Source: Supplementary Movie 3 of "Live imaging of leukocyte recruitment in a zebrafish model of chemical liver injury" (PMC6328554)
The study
The authors use transgenic zebrafish larvae whose hepatocytes express the bacterial enzyme nitroreductase (NTR), which turns the pro-drug metronidazole (Mtz), added to the bath, into a cytotoxic compound. They image the liver and fluorescent immune cells in living, anaesthetised larvae, with and without Mtz.

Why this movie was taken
It is the untreated control for a companion movie of a larva given Mtz for 24 h. Liver imaging in the paper was done at 8 days post fertilization, with larvae mounted ventral side up in agarose. The liver expresses fabp10:NTR-mTurquoise2 (called cyan in the legend, shown as blue here); macrophages express mpeg1:eGFP (green). Single panel; each frame is a Z-projection of a spinning-disk confocal stack (2 µm z-steps). The printed clock runs from 00:00 to 15:00 (min:s) over 46 frames, so about 20 s per frame if evenly spaced. Scale bar 50 µm. It is not stated whether this untreated larva was in the 0.2% DMSO carrier used for controls.

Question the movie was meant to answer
Without Mtz, where are the macrophages relative to the liver, and what do their shapes and movements look like over 15 min?

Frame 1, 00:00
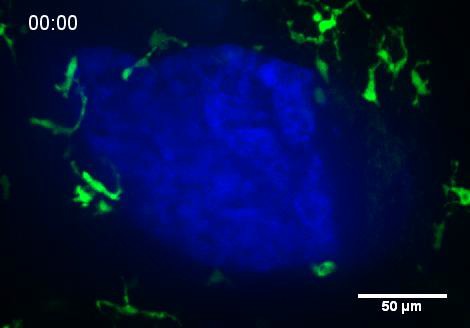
The larval liver is intact and at rest, with macrophages stationed mostly around it. Hepatocytes make up most of the organ, handling metabolism and secreting plasma proteins and bile. Here they switch on the hepatocyte promoter fabp10, so they carry NTR-mTurquoise2, and they form a continuous mass about 150 µm across without obvious holes or fragments. The darker streaks within it may be vessels or simply uneven expression. NTR should be harmless without metronidazole, so these cells are armed but not being poisoned.

The mpeg1:eGFP macrophages are phagocytes that survey tissue by extending processes and engulf dying cells when they meet them. Most lie at the liver's margin or tens of micrometres beyond it, and the central liver has almost none. Many are slender or branched, with some processes spanning tens of micrometres, a shape usually associated with surveillance. One at the liver's edge is compact, with a dim centre that could be a vacuole or the nucleus. Because depth is projected, cells overlapping the rim could lie above the liver, perhaps in the skin, rather than inside it.

The movie will test whether, without hepatocyte injury, these macrophages stay put while probing or move toward the liver. One frame cannot show motility.

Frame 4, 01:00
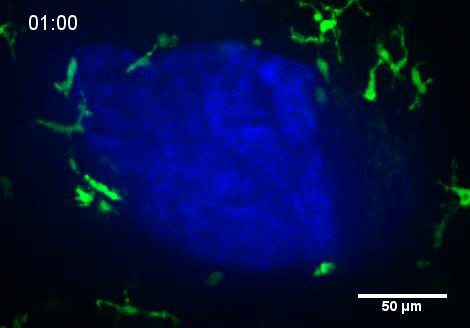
The macrophages are probing in place: over this minute they reshape their processes while their cell bodies mostly hold position. At the liver margin, one macrophage draws in a side arm by roughly 5 µm, and its rounded tip narrows to a taper. Its neighbour loses the far end of a long curved process, while short new tips sprout from the remaining part beside the hepatocytes. A faint arc from the nearby cluster also fades, through retraction or by leaving the imaged depth. Beyond the liver, another cell lengthens a process as others barely change.

Such fast turnover probably reflects actin assembly pushing tips out and actomyosin pulling them back, letting a cell sample its surroundings without migrating. The compact cell's dim centre changes shape within 20 s, breaks into gaps between bright lobes by 00:40 and is filled by 01:00, making a fixed nucleus less likely than a transient vacuole or a gap between folds, though rotation could hide either.

The hepatocyte mass remains continuous, and no macrophage body visibly advances into it.

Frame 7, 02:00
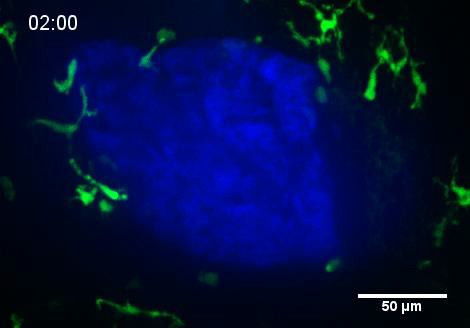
The macrophages keep remodelling around an undisturbed liver, and two now shift part of their cell mass as well as their processes. At the margin, one macrophage withdraws a process overlying the hepatocytes by about 7 µm, fastest at first and then slowing. The link to its rounded part outside the liver thins and straightens, as if actomyosin were pulling the extended end back; tilting out of the imaged depth could exaggerate this.

In the nearby cluster, an elongated macrophage gathers cytoplasm toward its liver-facing end, which pushes out a small knob a few micrometres long, while its rear thins into a beaded strand. That polarity resembles the start of crawling, but the strand stays in place, so it may only be redistribution. At the opposite margin, a compact macrophage moves about 5 µm along the rim, drawing in its pointed end and dimming, perhaps as it changes depth.

Retraction and extension side by side argue against a shared pull toward the liver, as expected while hepatocytes remain intact.

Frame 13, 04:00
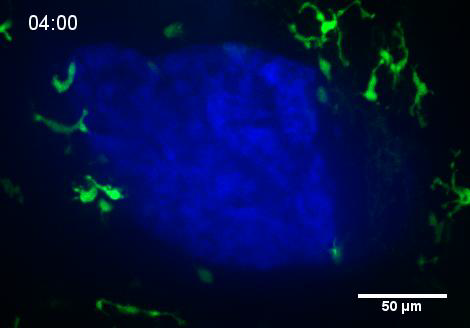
The macrophages at one side of the liver are pulling in long processes, and without hepatocyte damage this does not become a march into the organ. Between about 02:20 and 03:00, the clustered macrophage loses its beaded rear strand, roughly 20 µm, yet its liver-facing end does not advance; the polarity I noted led to rounding up rather than crawling. Its neighbour's arm along the hepatocytes shortens by about 13 µm to a small hook. Actomyosin contraction could do this quickly, although the near-synchrony on one side means a small depth shift may contribute.

I read the adjacent thinning link as a process being pulled back, but it vanishes without the inner end rejoining the rounded body, so this may be two cells separating, a shed fragment or a link leaving the imaged depth.

At the opposite corner, the compact macrophage creeps about 7 µm along the rim, then sprouts fine spikes. Further out, branched cells keep their places, one extending a process. The hepatocyte mass stays continuous.

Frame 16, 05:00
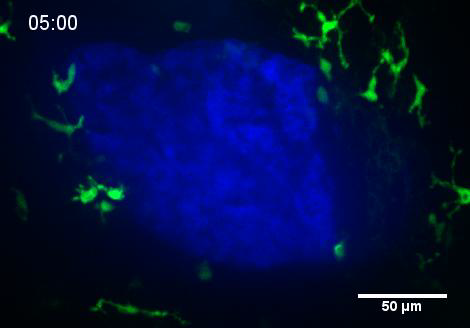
The macrophages keep changing shape quickly, and an untouched liver still gives them no common direction. At the liver's corner, the compact macrophage withdraws the spikes it had just sprouted: they shrink and swing sideways, and by 04:40 the cell is a smooth oval. It then shows a bright edge around a dimmer interior, which could be a fold, a vacuole or the nucleus. Its spikes were therefore probably brief, actin-driven probes that never steered it into the organ.

Beyond the opposite margin, a branched macrophage absorbs its side twigs into a smooth wedge, mostly within 20 s, while another puts out a short new spike. The slender cell by the hepatocytes pulls back its liver-facing foot by about 3 µm as hair-thin processes appear along it.

Two dim macrophages do shift, by roughly 5 and 10 µm in the minute, and lengthen or round up; crawling is likely, and fast for the second cell, though depth changes could contribute. Neither enters the liver. The hepatocyte mass stays continuous, its slight shifts being no more than tissue movement.

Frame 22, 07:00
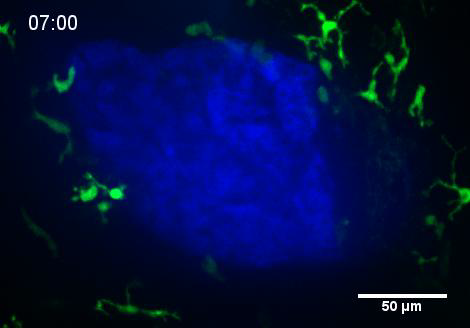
Two behaviours now separate: the bright, branched macrophages probe in place, while several dim ones travel, still without a common direction. Outside the liver, a dim macrophage stretches into a thin strand and shifts nearly 20 µm, roughly parallel to the margin. That is about 9 µm per minute, well above the roughly 2 µm per minute reported for macrophages in the embryonic aorta region (PMC8115330), and fits an elongated, actin-driven migration. The compact corner cell slides about 10 µm along the rim as it steadily fades, probably passing deeper.

At another margin, one dim macrophage elongates toward the liver, and faint mpeg1 signal overlapping the hepatocytes spreads about 15 µm along the rim. This could be one cell relocating or two; projection cannot show whether it is inside the organ or over it. The liver ends within about 1 µm of where it began, so tissue drift is not responsible.

The slender macrophage gives up its liver-facing foot, and a process appears along the margin instead. Clustered cells round up, while a distant one sprouts a side branch. The hepatocyte mass remains continuous, so this motility looks like baseline patrolling.

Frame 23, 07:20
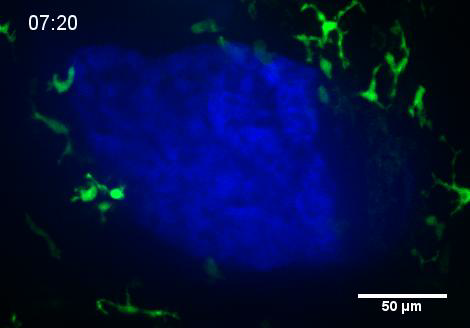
The liver shifts slightly as a body while the macrophages keep up their uncoordinated probing. The hepatocyte mass moves about 2 µm without losing continuity, probably pushed by nearby gut or body movement. The bright, branched macrophages beside it hold their places, which suggests that they sit in a mechanically separate layer, perhaps the overlying body wall or skin. Some dim rim cells shift by a similar amount, so their displacement here need not be crawling.

At the upper rim, one dim macrophage pulls away from the mpeg1 signal overlapping the hepatocytes, and the thin connection between them is lost. This favours my two-cell reading, though a process leaving the imaged depth could look the same. The thin strand-shaped macrophage beyond the liver advances about 5 µm, partly by drawing in its rear. A distant branched cell swings a process by several micrometres, while the corner cell has spread into a faint, diffuse patch along the rim.

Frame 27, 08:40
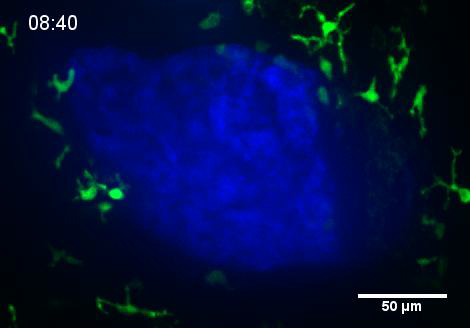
The macrophages are still patrolling the liver's surroundings, and one changes shape completely without stopping. The strand-shaped cell beyond the liver draws itself into a compact body by about 08:00, then spreads short branches, yet it has moved roughly 15 µm since 07:20 and still advances about 5 µm per minute as it branches. Here, branches do not mark a stationary cell. Macrophages in zebrafish embryos also pass through round, elongated and star-like shapes while migrating (PMC8115330), probably as actin and actomyosin activity is redistributed within the cell.

At the upper rim, what looked like one dim macrophage resolves into two: one stays while the other stretches and slides about 10 µm along the liver's edge. Their divergence makes crawling likelier than tissue drift for this cell. At the corner, the faded macrophage persists as a faint patch about 5 µm further along the rim. The slender macrophage's link to its process along the margin also disappears, so that process may belong to a second cell.

Among the bright cells, one arm shortens by about 7 µm while a neighbour's tail lengthens, with their bodies nearly fixed. The hepatocytes remain continuous, and nothing converges on them.

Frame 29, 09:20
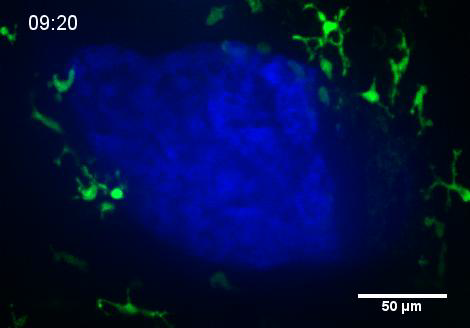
The macrophages switch between compact and branched shapes in both directions, and shape still does not predict travel. Outside the liver, a slender cell near the bright cluster becomes branched mainly after 09:00, sending a thin process toward that cluster. Farther out, the former strand-shaped traveller smooths its short branches into a spindle while its body moves on by about 4 µm. Actin-driven protrusion and actomyosin retraction probably alternate within each cell.

At the upper rim, the sliding macrophage moves another 6 µm or so, its body gathering where its thin leading end had been. The hepatocyte mass shifts only about 2 µm and in a different direction, so this is probably crawling over or along the liver. The faint corner macrophage thins and stretches about 5 µm further along its side of the rim.

A large branched macrophage shortens one arm while its processes outline a ring several micrometres wide. This could be arms crossing in projection or a cup closing; no engulfed target is visible. The hepatocytes remain continuous, without macrophages gathering on them.

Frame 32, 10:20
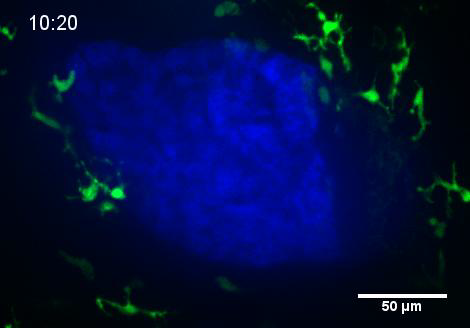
The macrophages keep exploring on several sides of the liver, and at one margin they come close to touching each other. A process from the bright cluster lengthens until, by 10:00, a thin beaded strand nearly spans the gap to the slender neighbouring macrophage, which also shows a longer tail. They may be making contact, but projection could align processes at different depths, and part of the strand may be a separate cell that was already there. The cluster's round, bright cell briefly points toward the hepatocytes without advancing.

The ring in the large branched macrophage persists while its other arms rearrange, about 5 µm wide around a dim centre. No enclosed target appears, so a vacuole, a cup or crossing processes all remain possible.

Further out, one macrophage extends a tail and another shortens an arm by about 7 µm. The rim traveller slides another 8 µm or so along the liver, thinning and dimming, while a thin, faint tip from the corner macrophage reaches about 10 µm further along the rim from the other end. A dim cell beyond the upper rim moves away from the liver. The hepatocytes remain continuous, with no shared pull toward them.

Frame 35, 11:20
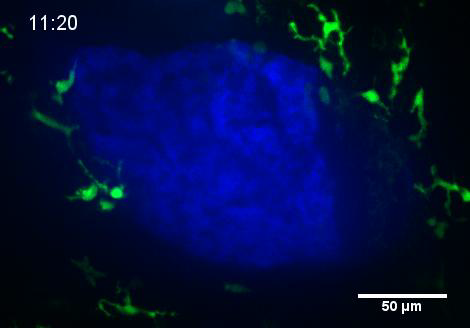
The macrophages redirect their probing, and the possible contact between the bright cluster and its slender neighbour does not visibly last. The beaded strand between them thins into a faint, broken trace, through retraction or by leaving the imaged depth. As it does, the cluster's round cell raises a new process, about 18 µm long by 11:00-11:20, over the liver's edge. The slender macrophage forms a knob at its liver-facing end by 10:40, which becomes a process roughly 9 µm long reaching toward the hepatocytes; its body stays behind, so this is sampling rather than migration.

Just along the margin, a cup-shaped macrophage loses its outer arm and lengthens the liver-side one by about 7 µm, mostly between 10:40 and 11:00. It leaves no visible engulfed target, so the cup was probably two probing arms. Actin growth is likely being redistributed within the cell.

Further out, the dim spindle sprouts branches again while moving about 5 µm, so its shapes are reversible within one travelling cell. Another dim cell shifts about 6 µm along the liver's outline, and the corner macrophage is barely above background, probably deep. The hepatocyte mass shifts slightly but stays continuous, and no macrophage body clearly moves into it.

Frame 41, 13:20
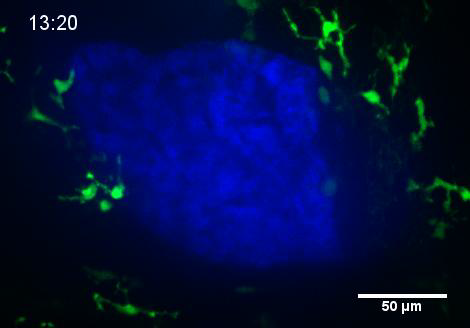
One dim macrophage gathers itself and crawls along the liver's edge while the others swap probes. From about 12:00, a faint mpeg1 streak on the rim condenses into a rounded body under 10 µm across, which brightens and moves about 10 µm along the margin by 13:20. A weak trace along the same rim links it to the compact corner cell that had faded while heading this way. It is therefore probably that cell returning toward the imaged depth, although a second deep cell could look the same. It follows the margin instead of turning inward, and projection cannot show whether it lies in or over the liver.

Beyond the upper rim, a macrophage lowers a process toward the dim round cell there, which has drawn about 5 µm away from the liver; by 13:00 their signals merge, a possible contact.

In the bright cluster, the remaining strand toward the slender neighbour shortens by about 10 µm to a knob, while an outward process lengthens. The slender cell gathers cytoplasm at its far end and its liver-facing process thins, confirming sampling rather than entry. Opposite, the large branched cell straightens and extends an arm, its ring still present without a visible target. The hepatocytes remain continuous.

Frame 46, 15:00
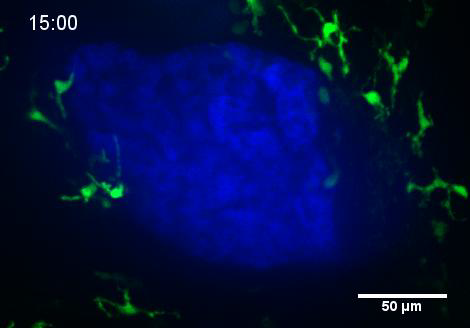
The macrophages end the movie as they began it, probing around an intact liver without converging on it. The round mpeg1 cell travelling along the hepatocyte margin slows and polarises after 13:40, stretching into a wedge with a tapered tip that points along the rim and slightly outward. Its body shifts only about 3 µm, so it is probably an active macrophage pausing to probe rather than debris. At the upper rim, the process and the dim round cell that seemed to touch draw apart by 15:00, so any contact lasted only a minute or two.

In the bright cluster, the thin process overlying the liver's edge lengthens by about 12 µm, mostly after 13:40, while the cell bodies hold still. Actin-driven extension is likely, though tilting into the imaged depth could contribute. The slender macrophage shortens its liver-facing process, whereas the cup-shaped cell lengthens its tail, so neighbours still act independently.

The hepatocyte mass remains continuous. In this larva, then, 15 minutes without Mtz brings lively surveillance and some crawling but no evident recruitment; projection still leaves contact with the liver unresolved.

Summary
Macrophages patrol the surroundings of the intact liver by pushing out and withdrawing processes, probably through actin assembly and actomyosin contraction. Hepatocytes carry NTR-mTurquoise2 but receive no Mtz, and their mass stays continuous from 00:00 to 15:00.

Bright, branched mpeg1:eGFP macrophages mostly hold their bodies in place while their arms turn over within tens of seconds. Beside the liver, long processes shorten or disappear between about 02:20 and 04:00, leaving compact cells. A beaded strand almost bridges two neighbours at 10:00-10:20, then breaks up by 11:20, while another process rises over the liver's edge and lengthens by 15:00.

Dimmer macrophages travel more. One covers about 70 µm between 04:00 and 12:20, following the liver's outline at a distance and changing shape as it goes. Another slides along the upper rim from about 07:20 and fades by 13:00. The compact corner cell runs along the same side in the opposite direction: it fades from 05:20, is barely visible at 10:40-11:40, and probably regathers as the rounded cell that brightens from 12:00 and polarises after 13:40, about 50 µm from its start. These routes follow the margin and share no direction, so they fit baseline surveillance better than recruitment.

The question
Without Mtz, most macrophages lie around the liver; some overlap its rim, and almost none overlap its centre (00:00, 07:20, 15:00). Shapes range from branched or slender to compact. Most bright cells probe in place, while several dim cells crawl at roughly 5-10 µm per minute, without convergence (04:00, 07:20, 10:20).

The movie answers the shape and movement part clearly for this larva, but location only partly. Projection cannot separate cells inside the liver from those above or below it, and dim or deep macrophages could be missed. In the paper's companion movie after 24 h of Mtz, dozens of rounded mpeg1-positive bodies overlap a fragmented liver, but one larva on each side cannot give normal variation. The DMSO status is also unstated.

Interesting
1. A single dim macrophage, followed from frame to frame, passes from strand to compact, branched, spindle and branched again while it keeps moving (05:00-11:20). Branching therefore need not mean standing still. High confidence for identity, moderate for mechanism. Track such cells in 3D with an F-actin reporter.

2. The hepatocyte mass repeatedly shifts by 1-3 µm (04:00, 07:20, 15:00) while neighbouring bright macrophages hold still; one faint rim signal partly follows the liver. The bright cells may occupy skin or body wall, so proximity to the liver need not mean residence in it. Moderate confidence for the bright cells, low for the faint ones. Use orthogonal views with skin and vessel markers.

3. The bright cluster has a faint arc over the liver's edge at 00:00, lacks it at 04:00, and raises a process over much the same place from about 11:00. Macrophages may resample a preferred path, such as a vessel or matrix. Low confidence, since depth changes or different cells could explain it. Record longer with vessel and matrix labels, and compare repeat visits with randomised paths.

